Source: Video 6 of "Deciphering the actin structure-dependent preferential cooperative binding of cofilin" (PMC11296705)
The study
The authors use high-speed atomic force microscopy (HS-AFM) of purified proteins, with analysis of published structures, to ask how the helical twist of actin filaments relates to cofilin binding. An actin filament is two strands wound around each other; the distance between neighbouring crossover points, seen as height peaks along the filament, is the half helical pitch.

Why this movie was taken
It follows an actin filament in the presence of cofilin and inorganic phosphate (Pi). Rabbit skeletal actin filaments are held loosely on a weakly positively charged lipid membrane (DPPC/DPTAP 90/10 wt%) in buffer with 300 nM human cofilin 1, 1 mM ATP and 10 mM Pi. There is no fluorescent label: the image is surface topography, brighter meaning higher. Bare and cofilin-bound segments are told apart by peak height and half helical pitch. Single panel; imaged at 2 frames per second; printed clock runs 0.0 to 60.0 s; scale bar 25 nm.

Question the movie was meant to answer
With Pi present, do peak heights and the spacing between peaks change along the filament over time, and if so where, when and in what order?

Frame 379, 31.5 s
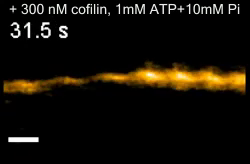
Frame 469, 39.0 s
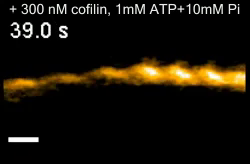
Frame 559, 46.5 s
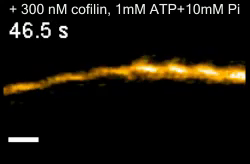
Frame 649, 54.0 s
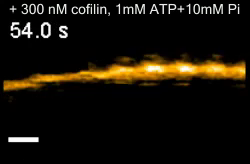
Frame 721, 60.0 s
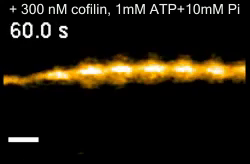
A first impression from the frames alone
Two late one-turn jumps of the cluster front: burst growth or stick-slip sliding of the filament. Seen: the front moves one crossover between 53.5 and 54.5 s and another between 58.0 and 58.5 s. Each time the same profile returns: a narrow, partly raised leader ahead of full-height turns. The earlier turns took many seconds to convert. By rough reading, the first jump fits either a shift of all cluster crossovers by about 20 nm toward the bare end, or growth with the old crossovers moving about 6 nm the other way. The second fits a shift of about 27-28 nm, and growth in place also leaves old crossovers within a few nm of new ones. Inference: the slide direction matches the slow earlier drift of the cluster crossovers, whereas growth would need that drift to reverse at the first jump. If this is sliding, growth rates from a fixed window are overestimated. If it is growth, about ten cofilins bound per half helix within about a second, a striking cooperative burst despite Pi.

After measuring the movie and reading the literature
Cofilin cluster's late jumps: probably fast growth
In this one movie the cofilin-coated part of an actin filament lengthens by one helical turn within about a second, twice; the images lean towards rapid growth with twisting, which the paper already lists, but sliding of the whole filament is not ruled out.

A cofilin cluster on one actin filament gains a helical turn at about 54 s and another at about 58.5 s. Both of 2 jumps are real: they persist in every later frame and no image is spliced or repeated.

The test that would settle the cause, a fixed mark or a view of the far end of the cluster, cannot be run here. The first reader's arithmetic is right: profiles overlay if everything slides 19 nm and then 28 nm, with correlations of 0.97 and 0.95. Because the pattern is periodic, adding one turn looks nearly the same.

What leans toward growth is mainly one frame, at 54.0 s. The old cluster crossovers and the bare crossover are already at their new places, yet the front crossover is only partly raised and the next is half raised. After a slide the front would be an old, full crossover. The frame has scan streaks, and the second jump offers no such intermediate. At the second jump, crossovers far from the front end up where they were, while one near the front is displaced and relaxes within a second.

The claim that slow earlier drift is sliding is mostly wrong: cluster crossovers creep left while bare ones hardly move, as rotation would give. Yet both parts also jitter together by a few pixels, so some common axial motion or image drift exists.

Other movies are mixed. In Videos 9 and 10 the established cluster stays put in 4 of 5 front additions. In 1 of 5 it shifts by one turn while the neighbouring filament does not, and the rear peak drops. So slide-like motion, or loss at the rear, may happen in these samples. Only 3 of 7 rises measured took a single frame, and two of those partly fell back.

I put growth with local rotation at about 60-65% and sliding at 25-30%. Positions and heights are seen; rotation, stored torsion and the number of cofilins bound are inferred.

The paper already holds the growth reading. Fig. 7 shows these frames, Table 6 gives lags of 0.5 s and about 0 s, and Fig. 9B includes values near 22 molecules per second. What I did not find there is the crossover positions, the backward shift and a check against sliding. The authors' 2015 paper, partly read, suggested that membrane resistance to rotation could untwist neighbouring helix, so a torsional slip is plausible, but one event does not show it.

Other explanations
1. Axial sliding of the filament or a scan-offset jump (25-30%). For: overlays, jump 2 contour, common jitter, one slide-like event of 5 in other movies with a still neighbour. Against: the 54.0 s intermediate; the jump 1 contour does not favour -24 px (2.12 against 1.79 at 0, noise about 1 px); non-rigid relaxation at 58.5 s.
2. Image tear or poor tip tracking as full cause (about 5%). Against: the new state lasts 8 and 4 frames. It could still weaken the 54.0 s argument: the lowest band of that frame resembles the earlier state.
3. Growth with no rotation at jump 1: rejected, old cluster crossovers moved about 6 px against a frame scatter of 1-2 px.
4. Display or tip change: a brightness rise near 41 s shows the scale can change, but positions do not jump there.

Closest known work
PMC11296705 (source, passages, table and figures opened): the same two events, read as shortening then rapid cofilin filling. Left over: positions, the backward shift, and the test against sliding.
PMC4337605 (Ngo 2015, passages opened): nearest earlier paper; clusters grow by half helices on HS-AFM, also with Pi, and membrane resistance to rotation is suggested as a cause of passive untwisting nearby. Left over: a sudden slip, not in the passages read.
PMC7961102, PMC5945598, PMC10949937: seen in search only, not opened. Searches on torsional stress and cluster growth rates gave no direct match.

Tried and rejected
Contour registration: noise about 1 px, no clear verdict for jump 1, favours a slide at jump 2. Segment shifts: the bare part fits -21 or +22 px. The bare peak at 7-9 px as a fixed mark: too close to the image edge. Individual cluster heights as tags: tilt and clipping. A check's step search in Videos 9-10 had an index error and is discarded. Video 9 at 208.5-209.0 s, first taken as support, was moved to evidence against after checks. In Video 9 row 147 the neighbour control was unreliable. Colour brightness is a height proxy, not calibrated.

